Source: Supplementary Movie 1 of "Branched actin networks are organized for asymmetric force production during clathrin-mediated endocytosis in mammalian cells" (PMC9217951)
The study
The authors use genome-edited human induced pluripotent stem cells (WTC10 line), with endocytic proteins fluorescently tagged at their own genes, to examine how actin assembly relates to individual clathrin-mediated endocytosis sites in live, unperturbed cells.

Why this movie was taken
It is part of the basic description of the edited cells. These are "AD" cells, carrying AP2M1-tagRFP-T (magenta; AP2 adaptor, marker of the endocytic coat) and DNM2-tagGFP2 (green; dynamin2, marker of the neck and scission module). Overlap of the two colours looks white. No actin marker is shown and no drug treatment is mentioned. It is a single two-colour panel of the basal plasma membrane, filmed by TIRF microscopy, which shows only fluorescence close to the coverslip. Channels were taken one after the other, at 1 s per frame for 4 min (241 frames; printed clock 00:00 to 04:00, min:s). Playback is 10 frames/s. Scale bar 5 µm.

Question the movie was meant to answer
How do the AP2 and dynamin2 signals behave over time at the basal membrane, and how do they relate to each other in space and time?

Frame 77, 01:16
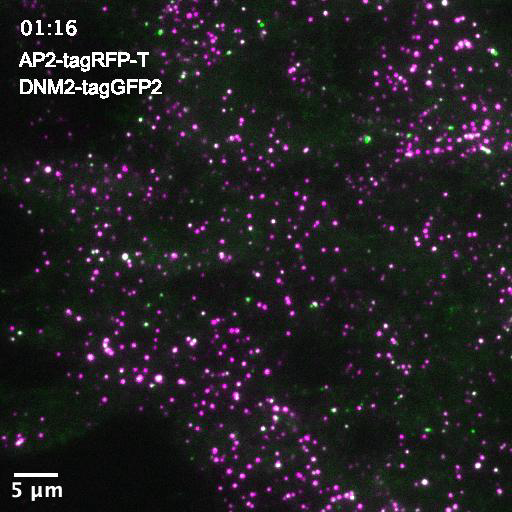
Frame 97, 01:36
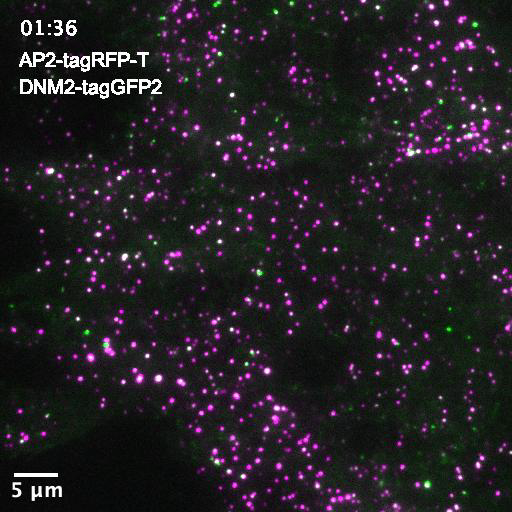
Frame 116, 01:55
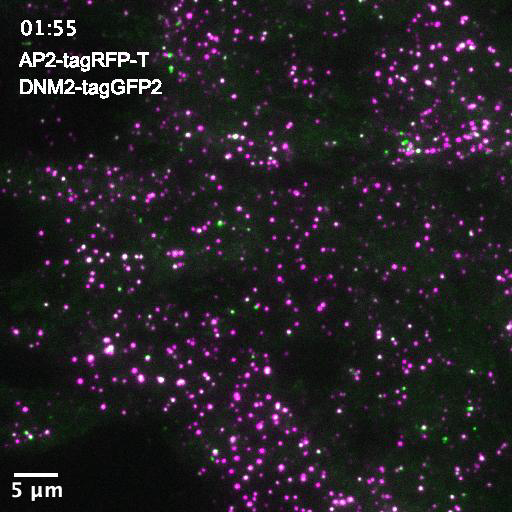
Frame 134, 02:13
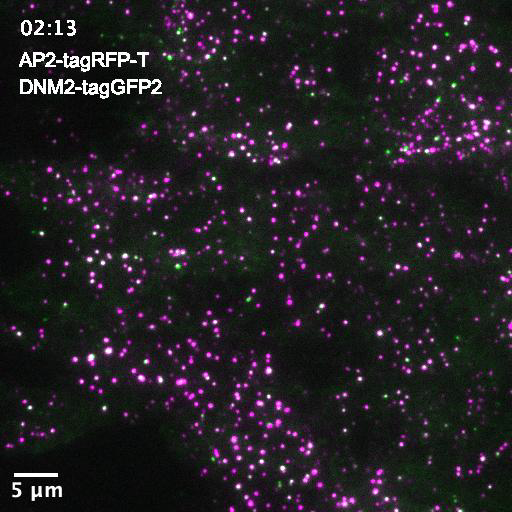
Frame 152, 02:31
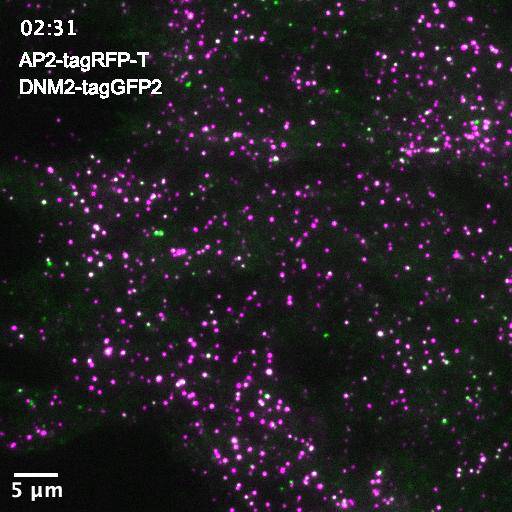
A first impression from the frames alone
A short cluster of coats grows into a long, nearly straight array of endocytic sites. Seen: around 01:08-01:29 the row is two or three touching AP2 sites. By 02:24-02:44 a diagonal chain continues from its right end. By 03:18-03:39 AP2 sites line up across a large part of the cell, roughly 15 µm by the scale bar. The line follows a faint band of dynamin2 haze already present in the first frames, next to a strip with few pits. The notes treat the row as a local cluster and do not explain why it lengthens. Inference: new pits may nucleate along a hidden linear template, such as an actin bundle or its edge, a membrane ridge, matrix, or the margin of an overlapping cell. Known from other work: actin and adhesion can position clathrin structures. Chance alignment in a dense field is possible.

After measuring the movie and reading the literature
Row of endocytic sites brightens, without shown template
In one cell of one movie a broken 17 µm line of endocytic spots becomes clearer over four minutes, but new spots are not significantly more frequent on it than on comparable lines, and the whole band of membrane brightens between the spots too, so a hidden template that seeds new pits is not shown.

Clathrin-coated pits form across the underside of a cultured cell. If they formed preferentially along a line, a fibre or membrane fold might be guiding them. The first reader saw touching AP2 sites lengthen into a row and proposed such a template. No actin, adhesion, matrix or membrane marker exists for this cell, so the cause cannot be tested here; what can be tested is whether the row exceeds chance. It is one row in one cell of one movie.

The row is visible. By three minutes a broken, kinked chain spans about 17 µm, along dynamin2 haze present from the start. Compared fairly with random lines, its late AP2 contrast and its brightening are in the top 2.0% and 2.3%. That is notable for a line chosen by eye, but not decisive.

It did not spread from one cluster. Thirteen sites per frame already occupied the band in the first 30 s, against 19.5 at the end, a 1.50-fold gain; adjacent strips gained 1.30- and 1.37-fold, the field 1.15-fold. Births did not progress along the row.

The key test is births. Random lines allowed the same adjustment matched its 24 late births in 9% of cases, and in 12-53% under stricter filters; local jitter gave p=0.11. Site positions were no straighter than jittered ones at seven times, although permuting brightness gave p=0.016 at one of them. Power is limited: 12 planted births were found 88% of the time, 4 only 20%. A weak template remains possible.

A final check corrected my own reading. With sites masked, the band between them brightened in both colours relative to the field: AP2 1.39-fold (median box 1.14) and dynamin2 1.06-fold (median 0.94), and the strip below brightened too. That fits a ventral band settling or spreading into the TIRF field, close to the reader's own refuting condition. This part is inferred, and the larger AP2 rise is not explained by closeness alone.

Evidence for a template remains: 31 late births against 22 expected, brighter sites, and survival to 80 s of 61% against 42% (p=0.09).

Movies 2 and 5 contain equally contrasted AP2 strips, but so does the bead movie, so strip contrast alone means little. The source paper analyses single sites and does not discuss rows. True alignment of AP-2 structures, with raised nucleation, is published where the tracks were imaged. The 'not real' verdict applies to template-guided growth, not to the visible brightening.

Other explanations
1. A linear template (actin bundle, matrix fibre, ridge) modestly favours site birth, size or persistence (about 20%). For: the items under AGAINST above; survival to 80 s 61% of 18 row tracks against 42% of the field (Fisher p=0.09); site brightness up from 78 to 95, field 66 to 73. Against: birth nulls, no progression. In Movie 2 strip contrast does not follow the blue-minus-red signal read as ARPC3 (r=0.01), but that does not report stress fibres, adhesions or matrix. Weak templates would be missed.
2. Movement of the strip towards the coverslip alone, without chance alignment (about 5%). For: checks. Against: the dynamin2 rise is small.
3. Flow sweeps sites into the line (about 5%). For: gliding sites. Against: 10 tracks enter and 7 leave by motion, with about 41 births. By contrast the y 140 band gains by flow (20 in, 3 out) while its births fall, so it is not a clean replicate of this row.
4. Drift or compression as sole cause: unlikely. Drift is small; 8-px block edges are visible but tracked sites are real.

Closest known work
PMC10431708 (opened), nearest: AP-2 structures accumulate along fibroblast-deposited tracks with raised nucleation and lifetime, and it cites accumulation along collagen fibres. Same: AP2 sites on lines. Differs: template imaged and nucleation compared with off-track membrane; here no template is seen and births are not significantly raised. Left as new: nothing established.
PMC2731173 (opened): pits recur at hot spots on the adherent surface; points, not lines.
PMC5511353 (opened): plaques overlap little with basal stress fibres; concerns plaques rather than rows of pits.
PMC10225744 (opened in part): flat clathrin lattices depend on matrix and integrin; no linear array in the passages read.
PMC6148028 (not opened; abstract): plaques depend on substrate rigidity.

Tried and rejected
Fixed 8-px strip births (26, 99th percentile) and optimised births against non-optimised lines looked significant; with equal optimisation 9% of random lines match. My earlier reading that constant raw dynamin2 haze (36-37) excludes approach to the coverslip was wrong: the field median falls meanwhile, so the band rises relative to it. Haze as a predictor of births: flat at 69-78 per 10^4 px above the dimmest tenth, 45 there, so closeness does not by itself set births. Global scans of detected sites never exceeded the jittered 95th percentile or null maxima. No march of births along the row.

